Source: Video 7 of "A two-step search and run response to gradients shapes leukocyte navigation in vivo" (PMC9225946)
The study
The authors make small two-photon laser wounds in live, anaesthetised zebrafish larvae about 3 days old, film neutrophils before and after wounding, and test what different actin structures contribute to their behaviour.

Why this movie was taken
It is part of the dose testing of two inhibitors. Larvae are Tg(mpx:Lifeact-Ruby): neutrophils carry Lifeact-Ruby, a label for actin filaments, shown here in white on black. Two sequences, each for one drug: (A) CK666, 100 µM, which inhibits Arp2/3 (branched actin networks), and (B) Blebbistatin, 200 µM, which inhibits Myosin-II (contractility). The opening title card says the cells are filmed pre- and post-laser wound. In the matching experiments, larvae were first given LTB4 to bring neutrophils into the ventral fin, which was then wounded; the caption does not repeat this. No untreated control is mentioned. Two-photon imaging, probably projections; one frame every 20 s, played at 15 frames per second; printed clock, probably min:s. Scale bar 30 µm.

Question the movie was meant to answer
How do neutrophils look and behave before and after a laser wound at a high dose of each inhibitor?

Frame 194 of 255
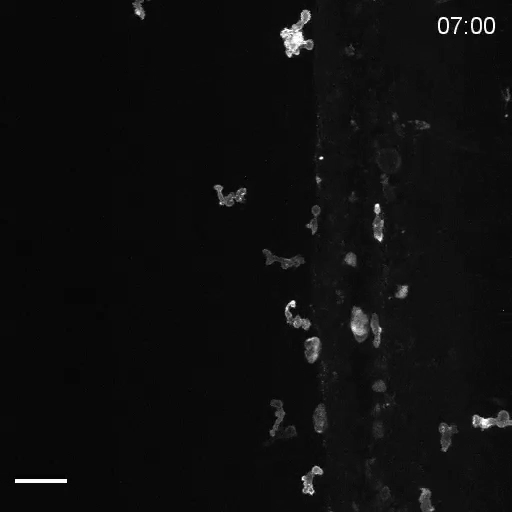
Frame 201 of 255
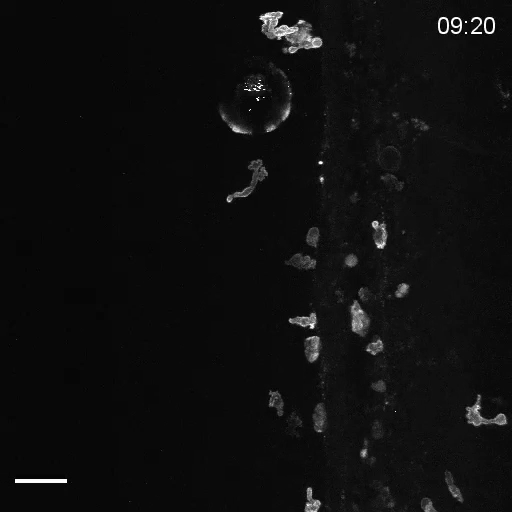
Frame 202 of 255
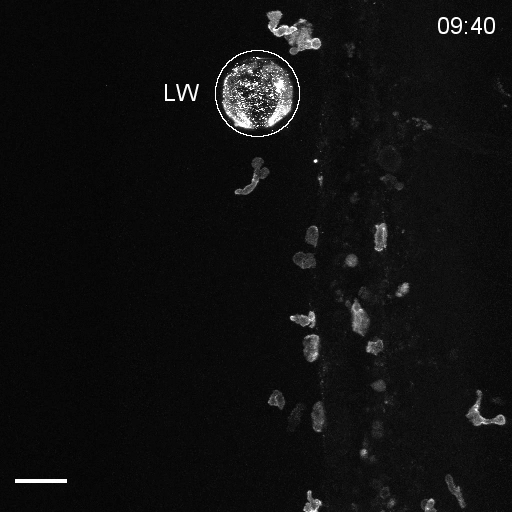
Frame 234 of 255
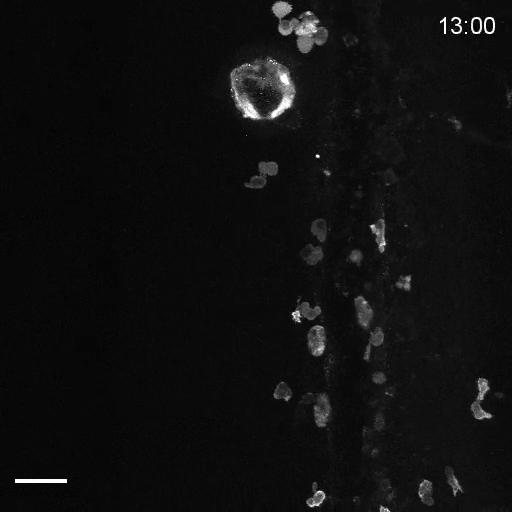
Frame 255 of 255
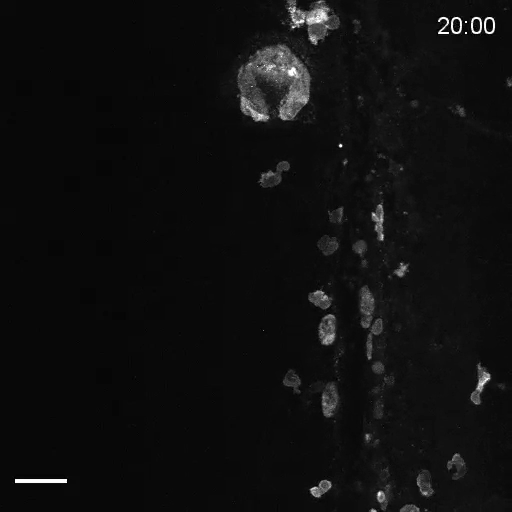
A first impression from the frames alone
Within 20 s of wounding, myosin-inhibited neutrophils swap ragged actin-rich edges for smooth, dim, swollen-looking lobes. Frames: at 09:20 the formerly hooked cell has a knobbly front. At 09:40 it has smooth, dimmer lobes. By 11:20 the uppermost group carries several smooth balls, and two border cells have become rounded and dim. Knowledge: blebs normally need Myosin-II pressure, so they are not expected at high blebbistatin. Larval fins sit in hypotonic water, and wounding can expose tissue to it. Inference: the lobes may be driven by osmotic swelling, or by a fast damage signal that collapses ruffles, rather than by contractility. Dilution of Lifeact by swelling would also explain the dimness. Residual Myosin-II or blebbistatin photodamage remain alternatives.

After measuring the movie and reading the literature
Neutrophils near a wound become smooth and lobed
In one blebbistatin-treated fish larva, one neutrophil and one cell cluster beside a laser wound swapped ragged actin-rich edges for smooth, rounded lobes within about a minute; the cause is untested.

The tests that would settle the cause, an isotonic bath, a volume marker, matched vehicle and a sham pulse, do not exist in these files. What follows is mainly a shape observation.

Two of the four objects named by the first reader change as described, in one larva. The hooked fin neutrophil, 48 µm from the wound, is ragged at 09:20 and carries two smooth lobes at 09:40; within about a minute its stalk is smooth. The cluster above the wound forms several smooth balls over the same period. In the fin cell Lifeact texture falls from about 0.25 to 0.17, four to five pre-wound standard deviations, but only from the second minute, and returns to 0.247 as bright spots reappear. The two border cells were already rounding.

Several measurements limit this. Only 3 of 19 tracked objects show a clear texture fall, and the median is 0.94. A CHT cell at 111 µm dims and loses texture about as much as the fin cell, while cells at 109 and 141 µm stay stable. Dimming therefore cannot be assigned to the wound; bleaching or focus may contribute. The cluster's area and the fin cell's modelled volume had both jumped at frame 201, before smooth lobes were seen, and projected fin-cell area stays flat. Swelling is not shown.

No other movie shows the same persistent balls (0 of 3). Milder smoothing appears in two: one of two CK666 cells, which then recovers, and by eye two of three head cells without inhibitor, at about 1 min rather than 20 s. DMSO changes are weak. At 150 µM blebbistatin 0 of 3 cells make balls, though one loses texture and another gains it. The V4 fin cells and V1 give no consistent effect.

My best guess, at about 40%, is a brief wound-triggered loss of ruffles in some nearby neutrophils, exaggerated at the high dose. Osmotic swelling, coincident shape change and photodamage remain open. Whether blebbistatin prolongs the state is inferred from one animal.

The source paper uses the movie to show that high doses disrupt locomotion. Figs 5 and S2 plot polarity, speed and search time; the review passages do not mention lobes. Fig. S5, which this movie supports, was not opened and no calls remain. The nearest opened paper describes chemoattractant-driven neutrophil swelling in vitro. What remains new is small: smooth lobes in two wound-adjacent objects of one treated larva.

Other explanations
Osmotic swelling, about 20%. For: larvae lie in E3 (hypotonicity is established knowledge); smooth balls; CK666 near cell area up at unchanged summed signal. Against: hooked-cell area flat, summed signal falls, volume estimate largely risen before lobes appear and biased by rounding. Not testable without a volume marker or isotonic bath.
Ordinary shape change or drug-driven slowing coinciding with the wound, about 15%. For: border cells rounded beforehand; texture varies both ways in V1 and V7B. Against: hooked-cell fall is 4-5 pre-wound SD.
Laser or blebbistatin photodamage, about 15%. For: about 900 mW pulse; drug phototoxic in blue light (abstract only). Against: hooked cell lay outside the scanned region; actin spots return. No sham pulse.
Bleaching, focus or projection as a cause of the dimming, about 5% for the whole finding but likely part of the dimness. For: the 111 µm cell dims equally. Against: it does not make lobes; two distant cells are stable.
Residual Myosin-II driving true blebs, about 5%; activity was not measured.

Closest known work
Nearest opened: PMC11219036 (passages). Human neutrophils lose 5-8% volume after chemoattractant exposure, then swell 15% by 20 min. Same: signal-linked volume change in neutrophils. Differs: in vitro, slower, no wound; no smooth-lobe response in the passages read. Left as new: smooth lobes in 2 objects of 1 larva at a wound under high blebbistatin.
PMC9225946 (source, passages and Figs 5, S2): same movie; reports slowing, not lobes.
PMC7372224 (passages): calcium fluxes of zebrafish neutrophils at necrotic tissue; candidate signal only.
Abstracts only, not opened: PMC12916771 and PMC7721437 (osmotic and ionic wound signals in larvae), PMC6805013 (bleb-based motion of confined neutrophils without branched actin), PMC4886532 (blebbistatin phototoxicity).
Seven searches of open papers found no match; that is not proof of absence.

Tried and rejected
Field-wide smoothing: rejected (median ratio 1.00, then 0.94). Near-cell-only dimming: rejected, a 111 µm cell dims as much. Border cells as clean responders: rejected. Swelling from area or modelled volume: not established. Dilution from summed signal: not testable, since a projection need not conserve signal and projection type is uncertain. Texture scores depend on shape and on noise in paused frames. First hooked-cell tracking failed after frame 196 and was redone. V4 tracking numbers were lost to the output limit, so V4 is by eye.

